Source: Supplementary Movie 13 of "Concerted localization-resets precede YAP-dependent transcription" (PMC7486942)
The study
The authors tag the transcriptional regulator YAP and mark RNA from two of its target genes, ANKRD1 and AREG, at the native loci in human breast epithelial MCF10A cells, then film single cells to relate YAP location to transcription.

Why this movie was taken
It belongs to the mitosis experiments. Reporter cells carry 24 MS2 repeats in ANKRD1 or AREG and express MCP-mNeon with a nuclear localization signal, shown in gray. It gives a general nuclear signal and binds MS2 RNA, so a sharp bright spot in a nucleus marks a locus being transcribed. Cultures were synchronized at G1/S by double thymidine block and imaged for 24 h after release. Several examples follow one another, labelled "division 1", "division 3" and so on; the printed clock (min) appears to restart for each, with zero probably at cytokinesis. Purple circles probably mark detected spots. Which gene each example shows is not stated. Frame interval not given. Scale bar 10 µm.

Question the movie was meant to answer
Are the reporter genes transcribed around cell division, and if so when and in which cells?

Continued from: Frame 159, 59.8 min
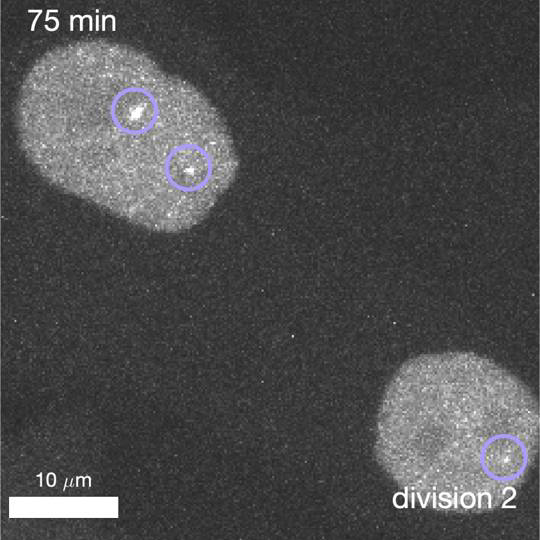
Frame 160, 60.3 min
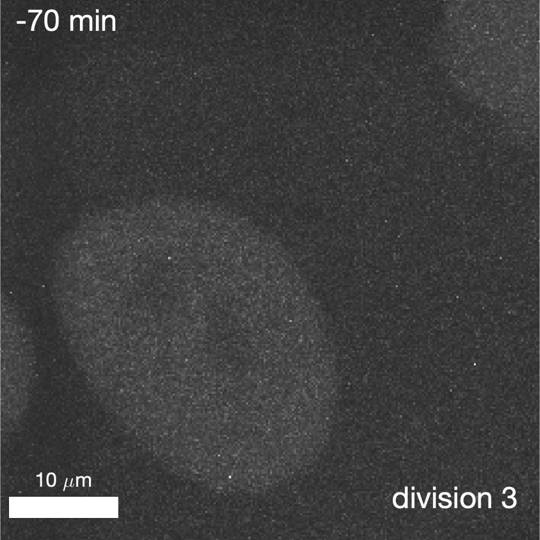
The movie has moved to a third AREG family, and its likely mother is still in interphase 70 min before probable cytokinesis, with no AREG site marked. MCP-mNeon fills a large oval nucleus, roughly 30 by 20 µm, above a dimmer surround. Its faint darker patches are probably nucleoli, which favours an intact G2 nucleus over a cell whose envelope has already failed. The size fits a replicated genome, although a flat, spread cell would also have a broad nucleus.

This nucleus holds much less signal than the preceding daughters' nuclei, probably because this cell expresses little MCP-mNeon or lies slightly out of focus. Scarce MCP can leave a weak AREG site undetected, so silence here may mean a pause between bursts or simply poor sensitivity. The single-pixel specks lie both inside and outside the nucleus, as noise would. A sudden fall in nuclear signal by about -50 to -30 min would confirm the G2 reading.

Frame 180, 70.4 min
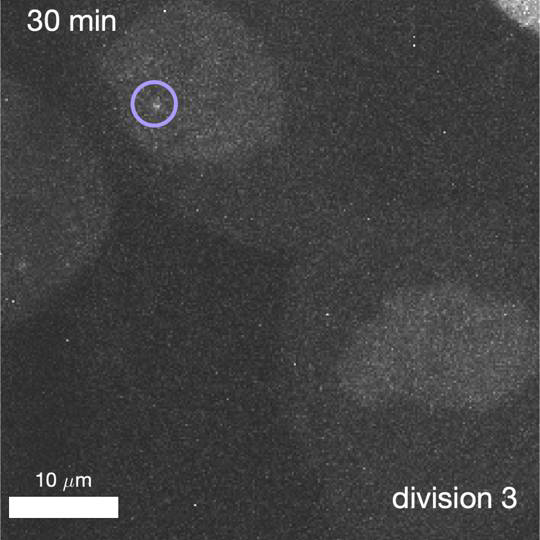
AREG has probably restarted in one daughter of this third AREG family by 30 min, shortly after its nucleus regained import. The circled site near the upper daughter's nuclear edge spans several pixels, unlike the single-pixel noise, which favours nascent MS2 RNA, but it must recur. Its sister's lobed nucleus has refilled at least as well yet shows no site, again suggesting that import alone does not set each allele's start. Both nuclei are only faint until 20–25 min, so earlier firing cannot be excluded.

The G2 reading of the mother holds: her nucleus is intact at -50 min, leaks at -45 and is gone by -40, with MCP-mNeon spread through the cell. She is still broad and draws in modestly by -20. At -5 min two daughters are already pinched apart, the upper with a dim patch that may be condensed chromosomes, so clock zero here falls after furrowing begins, as in the other families. By 30 min, nuclear borders are sharp and the nuclei lie about 33 µm apart.

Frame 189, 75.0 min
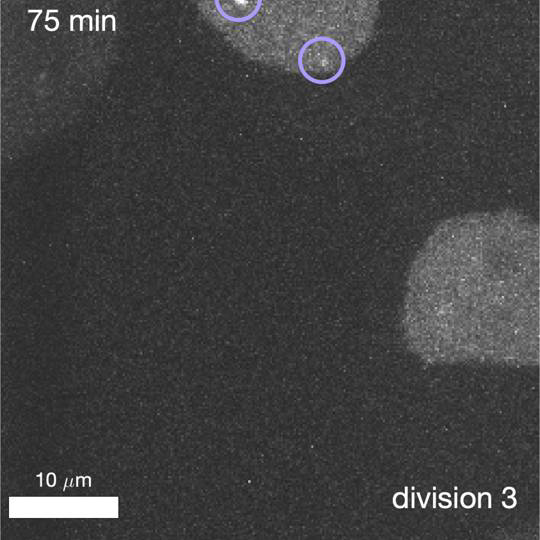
Both daughters of this family have reactivated AREG early in G1. The upper daughter's faint 30-min site recurs, so that restart was real, and the lower daughter starts by 35 min. This 5-min lag weakens my use of the silent sister at 30 min against a shared trigger. A common mitotic-exit cue, perhaps YAP-TEAD rebinding, could permit firing while each allele then bursts independently.

The upper site persists and is strong at 75 min, implying repeated initiation, although the frame edge cuts it. A second site appears at 60 min, is missing at 65 and returns weakly at 75. The pair keeps the same roughly 9 µm spacing and orientation, favouring two tagged alleles.

The lower site weakens at 45 min, peaks around 55 and is indistinct by 75, consistent with a burst ending or focus loss. MCP-mNeon still accumulates there, so reporter depletion is unlikely. A dim patch emerging by 55–60 min may be a re-forming nucleolus.

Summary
YAP works through TEAD factors at ANKRD1 and AREG, and MCP-mNeon marks the nascent tagged RNA. The first three families are ANKRD1, the last three AREG. Each mother's nuclear envelope holds the NLS-tagged reporter until breakdown, which falls between about -50 and -30 min in the five families filmed early enough. Two mothers fired weakly in late G2: ANKRD1 at -65 to -60 min, and AREG from -65 to -45 min, lost at -40 while the nucleus was still intact. No site is marked from breakdown to division. All six furrow by -5 min, and by 10–20 min they rebuild nuclei that import MCP. ANKRD1 restarts in both daughters of every family, at about 45–50, 15 and 30 min. AREG appears in one daughter at 65 min in its first family, at 35 and 50 min in the second, and at 30 and 35 min in the third. Firing then fluctuates, probably as bursts.

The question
The movie largely answers this. Yes, the loci fire around division: weakly in some late-G2 mothers, without marked sites in mitosis, and again in early G1, about 15–65 min after the printed zero. All six families restart, five in both daughters. The clearest evidence is the persistent spot from 15 to 50 min in ANKRD1 division 2, paired spots from 30 to 75 min in ANKRD1 division 3, and AREG sites in divisions 2 and 3. AREG onsets overlap ANKRD1's, so six families do not show a consistent gene difference. Mitotic silence is less secure, because dispersed MCP could hide weak RNA. Dim or cropped nuclei blur onset times, and YAP is not shown, so its role stays untested. Early-G1 timing fits genome-wide work in other human cells, where most genes first reactivate around cytokinesis (PMC7328517).

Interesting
Two AREG sites in one daughter nucleus, about 7 µm apart, restart together by 35 min and then rise and fall separately. If both are tagged alleles, bursting is set partly at each promoter despite shared YAP. I am fairly confident of separate sites, less of alleles. DNA FISH and 3D imaging of many G1 cells would test this.

Sisters often restart within 5–15 min of each other while families differ by 30 min or more, yet sister output diverges; in ANKRD1 division 3 one stays stronger to 75 min. A shared exit cue may permit firing while each locus sets its amount. YAP could be that cue: in dividing mouse embryo cells both daughters start with nuclear YAP (PMC8767199). Confidence is moderate, given focus effects. Correlating sister traces with nuclear YAP, with and without TEAD inhibition, would test it.

A body 2–2.5 µm wide brightens near one AREG daughter and roughly moves with it. It may be a micronucleus that imports MCP, perhaps after thymidine-induced replication stress. Confidence is low. DNA and lamin labels, and comparison with unsynchronized cells, would decide.

